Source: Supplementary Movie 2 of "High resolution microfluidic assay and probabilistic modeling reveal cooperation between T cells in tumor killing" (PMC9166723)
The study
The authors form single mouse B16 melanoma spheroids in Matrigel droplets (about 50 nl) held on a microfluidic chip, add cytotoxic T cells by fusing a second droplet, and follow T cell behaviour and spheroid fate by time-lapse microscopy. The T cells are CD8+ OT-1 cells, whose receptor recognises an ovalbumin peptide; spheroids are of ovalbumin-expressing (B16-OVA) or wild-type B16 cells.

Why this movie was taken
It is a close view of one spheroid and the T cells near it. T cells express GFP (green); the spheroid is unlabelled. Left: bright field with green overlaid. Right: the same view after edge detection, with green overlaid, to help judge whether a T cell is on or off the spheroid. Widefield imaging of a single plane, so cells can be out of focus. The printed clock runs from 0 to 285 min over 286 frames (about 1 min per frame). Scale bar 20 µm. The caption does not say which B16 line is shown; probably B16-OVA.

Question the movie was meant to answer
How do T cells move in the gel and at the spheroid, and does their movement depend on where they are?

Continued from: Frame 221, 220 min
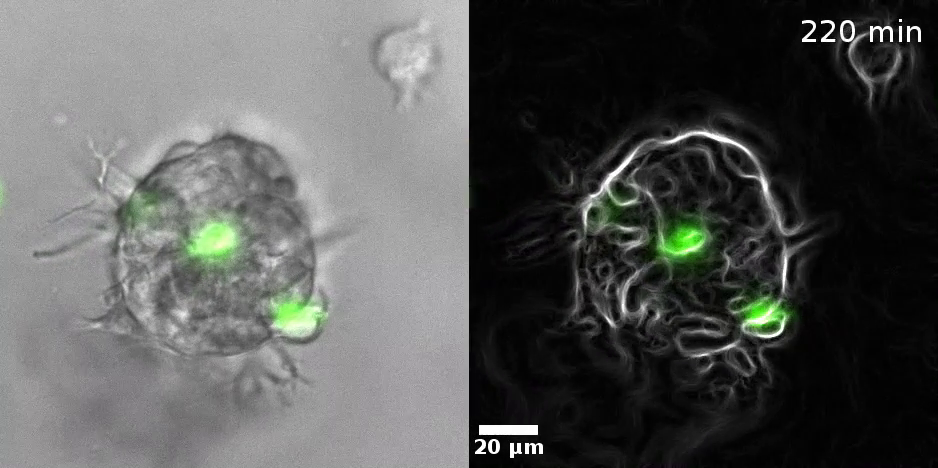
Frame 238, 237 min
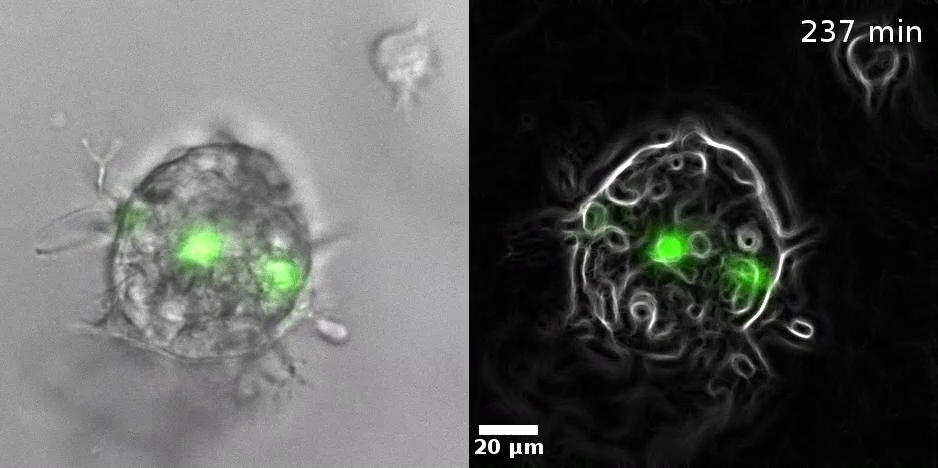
The newly arrived T cell leaves the protruding melanoma lobe and crawls just inside the spheroid's edge, so its settling at 220 min was a pause and not a stable synapse. It barely moves until about 226 min, then advances at roughly 2-3 µm/min between 228 and 231 min, elongated along the flank. It slows, turns inward and rounds up by 237 min, as if guided by the tumour border before adhering or probing again.

As it departs, the lobe collapses and a GFP-negative stalk appears outside from about 228 min and persists, its tip swelling to about 8 µm long. This may be a retracting melanoma process with a bleb. Its place and timing make T cell injury plausible, but retraction or uncovering could look the same.

The deeper T cell stays held, rounding up while shifting about 3 µm. Several ring-like tumour profiles now persist; one on the flank preceded the T cell's approach, so that cell probably did not cause it. The dim T cell at the opposite shoulder drifts back outward by about 4 µm over an oval, T cell-sized profile, so it has not gone deeper, but it stays at the shoulder.

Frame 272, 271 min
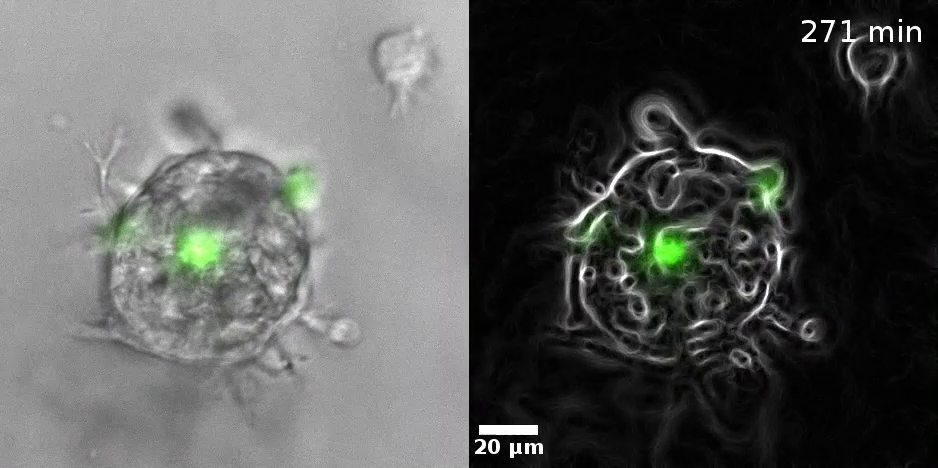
The T cell that had rounded up near the border resumes crawling, so its inward turn was another short pause. It spreads out, loops inward past the deeper T cell at roughly 3 µm/min by 243 min, then heads out again to the same flank nearer the dome, slowing to about 1 µm/min by 254 min. It passes the melanoma edge at about 256-258 min and stalls there from 260 min. Its GFP dims and blurs as it crosses, so it was leaving the focal plane; with its near-gel speed, this suggests crawling over the surface rather than squeezing through. Its stall outside the outline suggests adhesion more than confinement. The deeper T cell and the dim T cell at the opposite shoulder stay within 2-4 µm, so three T cells are now held at the tumour.

Where the roaming T cell had rested, a cluster of rounded, granular melanoma profiles stands out at 240-248 min. The swollen tip of the stalk enlarges and turns paler by about 256 min, like a growing bleb. Between 248 and 260 min the dome flattens, a GFP-negative body about 10 µm wide appears on a stalk above it, and a dark mass some 25 µm wide forms beneath, beside the T cell's new position. The isolated gel cell keeps its focus, favouring real retraction, blebbing or cell extrusion. T cell injury is plausible, but the spheroid stays cohesive and no marker reports death.

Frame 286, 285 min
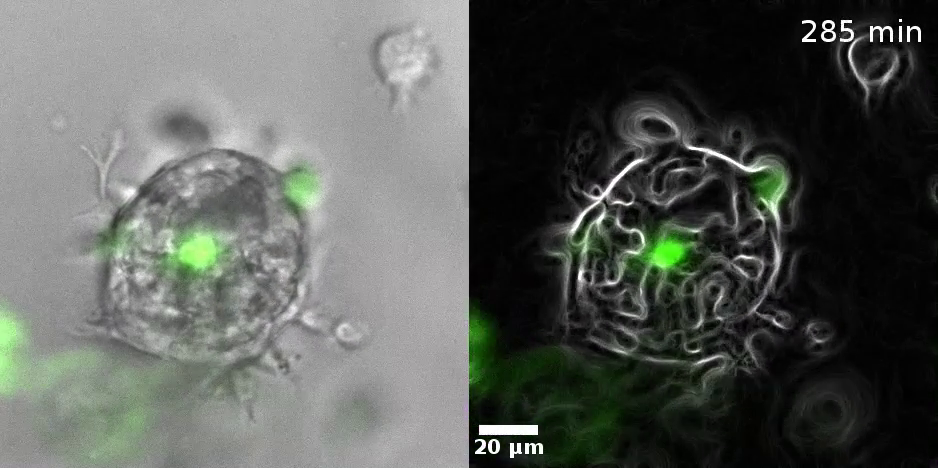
The T cell on the flank near the dome stays arrested while T cells in the gel stream past, so the contrast in behaviour persists to the last frame. It shifts by less than about 2 µm in 14 min and becomes smoother and rounder, extending its hold to about 25 min. Adhesion or a synapse would fit. The deeper T cell also keeps its place, but sends a thin arm toward the flank at 278-283 min and then largely draws it in, so it is held yet still probing. The dim T cell at the opposite shoulder stretches and slides about 4 µm along the edge, still attached to it after more than 70 min.

At least two defocused T cells enter the gel; one diffuse signal spreads toward the spheroid's underside at roughly 4-5 µm/min, partly through vertical motion, without demonstrated contact.

The stalked GFP-negative body settles closer to the melanoma dome and blurs, so its detachment as an extruded cell is not confirmed. The dark mass under the dome persists. The spheroid ends cohesive despite granular, remodelled contours. T cell motion here clearly depends on location; antigen dependence and killing remain untested.

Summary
OT-1 T cells search the gel by fast crawling and, on reaching the melanoma spheroid, switch to long holds broken by slow crawling. At 0 min the spheroid is intact, with spikes and lobes, and no T cell is clearly on it. One T cell meets its edge at 24-29 min, crosses the outline by 34 min and stays nearly still until about 67 min; from about 50 min a rounded melanoma profile appears against it. It crawls inward from 69 to 108 min, then remains mostly held to 285 min, reshaping and creeping briefly at 180-185 min. A second arrives by way of a melanoma protrusion at about 202 min, pauses, leaves at 228-231 min, loops inward past the first at about 243 min and is held on the same flank, nearer the dome, from 260 min. A third, dim T cell waits among processes at the opposite shoulder from about 185 min, crawls in along them to reach the tumour at about 211 min, and stays there. Adhesion or repeated antigen-driven synapses would explain such stop-and-go behaviour; confinement could contribute. The spheroid loses its lobes and many spikes and becomes rounder and more granular, but stays cohesive. Killing is not shown.

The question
The movie answers partly. T cell motion clearly differs with location: in the gel, focused cells travel at roughly 2-9 µm/min in projection, with brief pauses, whereas at the spheroid they mostly move at 0.1-1.5 µm/min, with holds at 34-67, 138-176 and 260-285 min. The same cells slow after arrival (24-34, 202-220 min), which supports a local effect. The rule is not absolute: one T cell moved at 2-3 µm/min on the spheroid at 228-243 min, dimming out of focus as it neared the edge, as if crawling over the surface. Nor does nearness alone hold a cell: one turned back about 10-15 µm from the edge at 99 min and left. Few cells and a single plane limit the speeds and cannot firmly separate surface from interior. The cause, antigen or mechanics, cannot be read from this movie. In a companion film T cells build up on a B16-OVA spheroid, which starts to break up after about 6 h, while they only pass over a wild-type one that stays intact to 20 h; this favours antigen for lasting accumulation, and means that an intact spheroid at 285 min does not rule out later killing.

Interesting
1. Melanoma processes may act as footholds or tracks: the second T cell slowed and turned at a protrusion at 202-207 min, the third crawled along processes to the shoulder at 203-211 min, and another lingered near processes at 163-176 min but left. Confidence is moderate. Label tumour membranes, image in 3D and suppress protrusions.

2. T cell holds are reversible, with arms still probing at 126, 150 and 278 min. This could mean serial short synapses, or partial adhesion. In 3D co-culture most single OT-1 contacts with ovalbumin-expressing B16 cells are survived and damage adds up over several contacts (PMC8410835), so brief visits could still matter. Confidence is high for reversibility, low for cause. Combine a calcium reporter with wild-type B16 spheroids and integrin blockade.

3. Melanoma cells change shape both near T cells and away from them. Rounded profiles appear beside the first T cell from about 50 min and in the second one's wake at 240-248 min, which could be early injury; but the dome and shoulder are already reduced by 67 min, far from the only tracked contact, so tumour contractility or process retraction must also be considered, with rotation or focus as minor contributors. Confidence is moderate for the shape changes, low for their cause. Film spheroids without T cells, with a death dye and myosin inhibition.

